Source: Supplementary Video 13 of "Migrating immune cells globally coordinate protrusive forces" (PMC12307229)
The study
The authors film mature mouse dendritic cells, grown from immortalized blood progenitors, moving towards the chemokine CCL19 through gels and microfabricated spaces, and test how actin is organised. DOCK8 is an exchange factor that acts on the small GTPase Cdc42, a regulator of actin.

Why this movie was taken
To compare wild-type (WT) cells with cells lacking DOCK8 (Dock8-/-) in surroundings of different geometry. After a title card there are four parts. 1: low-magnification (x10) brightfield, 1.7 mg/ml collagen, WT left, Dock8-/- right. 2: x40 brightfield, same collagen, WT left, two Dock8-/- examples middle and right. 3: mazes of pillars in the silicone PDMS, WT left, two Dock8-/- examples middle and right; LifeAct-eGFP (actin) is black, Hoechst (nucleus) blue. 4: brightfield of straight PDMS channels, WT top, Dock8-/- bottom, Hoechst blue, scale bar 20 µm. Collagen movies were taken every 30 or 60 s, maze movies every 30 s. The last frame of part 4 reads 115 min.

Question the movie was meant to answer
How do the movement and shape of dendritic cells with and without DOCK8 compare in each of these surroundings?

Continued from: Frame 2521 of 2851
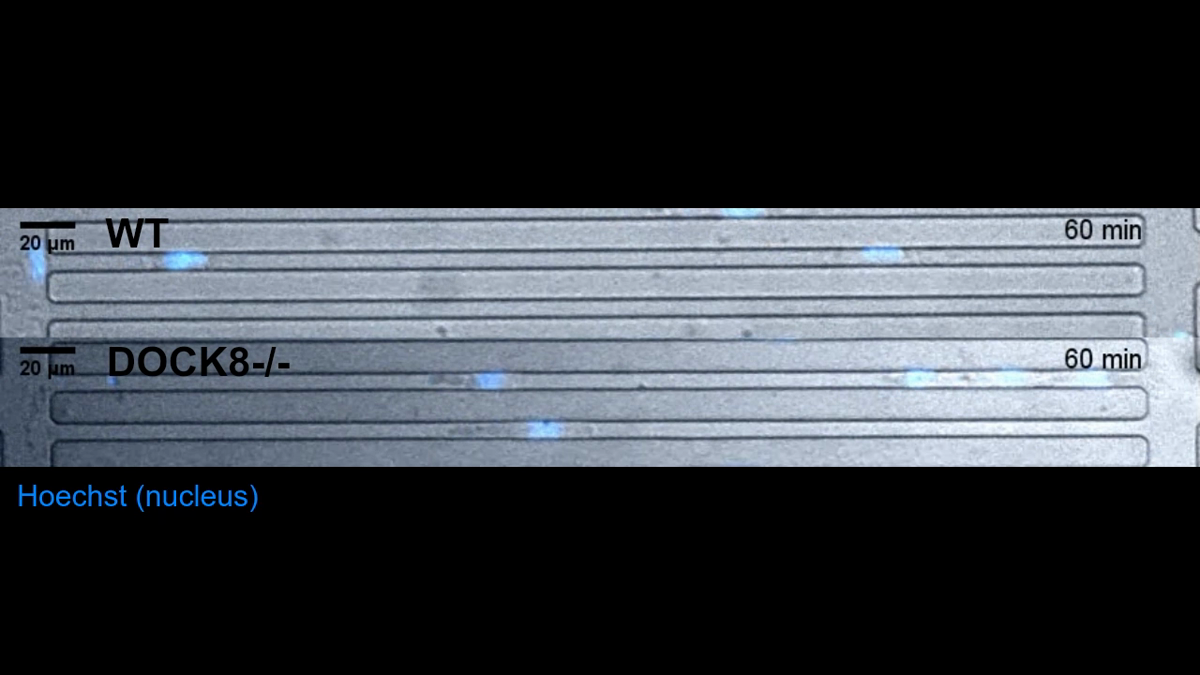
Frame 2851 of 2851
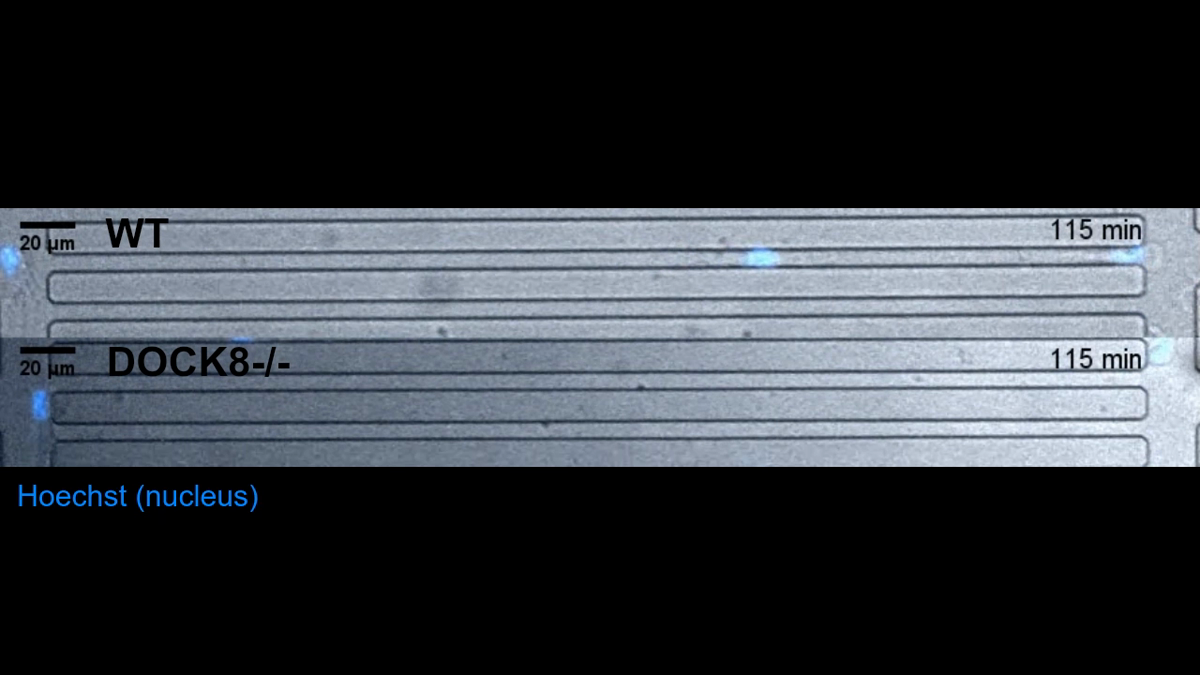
Dock8-/- dendritic cells keep running persistently along the single track, faster than wild type. Wild-type nuclei advance steadily at about 7.5-9 µm/min, whereas mutant nuclei make roughly 16-21 µm/min, including the last one, which crosses between 95 and 113 min. At about 74-75 min one mutant nucleus seems to jump back some 70 µm between successive images, too far for a crawling cell, so the mutant clip probably skips there and the cells before and after should not be linked. The mutants bunched near the far end leave in a train by about 65 min.

The small Hoechst-positive speck does not stay behind. It runs up the same channel from 40 to about 330 µm between 60 and 70 min, close to 30 µm/min, closing on the intact cell ahead. It is probably a nucleus-derived or small cell fragment, self-propelled or carried by flow, so some breakage on entry cannot be excluded.

One wild-type cell enters the lower channel from the exit at 68 min, moves in about 130 µm, nears an oncoming cell at 88-90 min and backs out ahead of it. A second does the same over a shorter distance, so polarity can reverse on one track.

Propulsion and nuclear squeezing thus survive without DOCK8. Set against the collagen and maze failures, this points to coordinating rival protrusions, probably through central actin that these channels cannot show.

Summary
Dendritic cells crawl towards CCL19 by pushing arms into gaps, committing to one and drawing nucleus and rear after it. In collagen at x10, both genotypes began mostly round (5 min). After about an hour wild-type cells advanced together at roughly 1.5 µm/min, while the mutants made less headway; thin, drawn-out cells appeared in both. At x40, a wild-type cell repeatedly branched and regathered. One mutant's stretched process snapped at about 8 min and probably left a crawling fragment, and it kept competing arms and probably shed more to 61 min. Another turned granular at 46-47 min, lost its beaded tether at 48-50 min and rounded. In mazes, wild-type cells advanced as linked units, often with dense LifeAct in the neck between pillars. One mutant crawled through nearly intact, one stalled, left pieces and condensed its nucleus (17-62 min), and one kept making and withdrawing arms until 130 min. In straight channels, mutants ran persistently and faster than wild type. The likely fault is in coordinating rival fronts and holding the body together, probably through central actin; Cdc42 activity was not seen.

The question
Largely answered for these examples. Where paths branch, some Dock8-/- cells keep or keep renewing rival arms, overstretch, fragment or die, while wild-type cells regather and advance (collagen x40, frames 541-1285; mazes, 1441-2035). At x10 (241-415) the mutants' population advance was weaker, though the smeared mutant background limits the comparison, and shape was only suggestive. One maze mutant stayed essentially whole. On a single track (2161-2851), six wild-type transits ran at about 7.5-13 µm/min and seven mutant transits at about 11-21 µm/min; the mutant clip has a jump at 74-75 min, and both panels' clocks are taken as given. A few selected cells cannot give frequencies or mechanism.

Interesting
1. Shed pieces behave differently. The collagen mutant's severed process probably kept crawling and reshaping for some 10 min, while the dying maze mutant's pieces rounded up and two vanished abruptly. A Hoechst-positive speck also ran up a channel at close to 30 µm/min. Fragment fate may depend on how much actin machinery is inherited. Moderate confidence for the first break, low for the speck's nature. Test: membrane label, LifeAct and Hoechst in 3D, plus laser severing of arms.

2. In the death clip the body roughened before the tether was lost, so degeneration may precede rupture; in the fragmentation clip the cell survived a clean snap. Breakage by itself may not kill. Moderate confidence, one cell each. Test: image calcium and propidium iodide entry during stretching, and cut wild-type tethers.

3. Mutants were faster in straight channels, with only the slowest mutant overlapping the wild-type range. A central actin pool could cost speed, or free actin for the front when lost. Moderate confidence in the speeds, low in the cause. Test: track many cells in matched channels with LifeAct, re-express DOCK8, and add a single junction to see whether the advantage disappears.

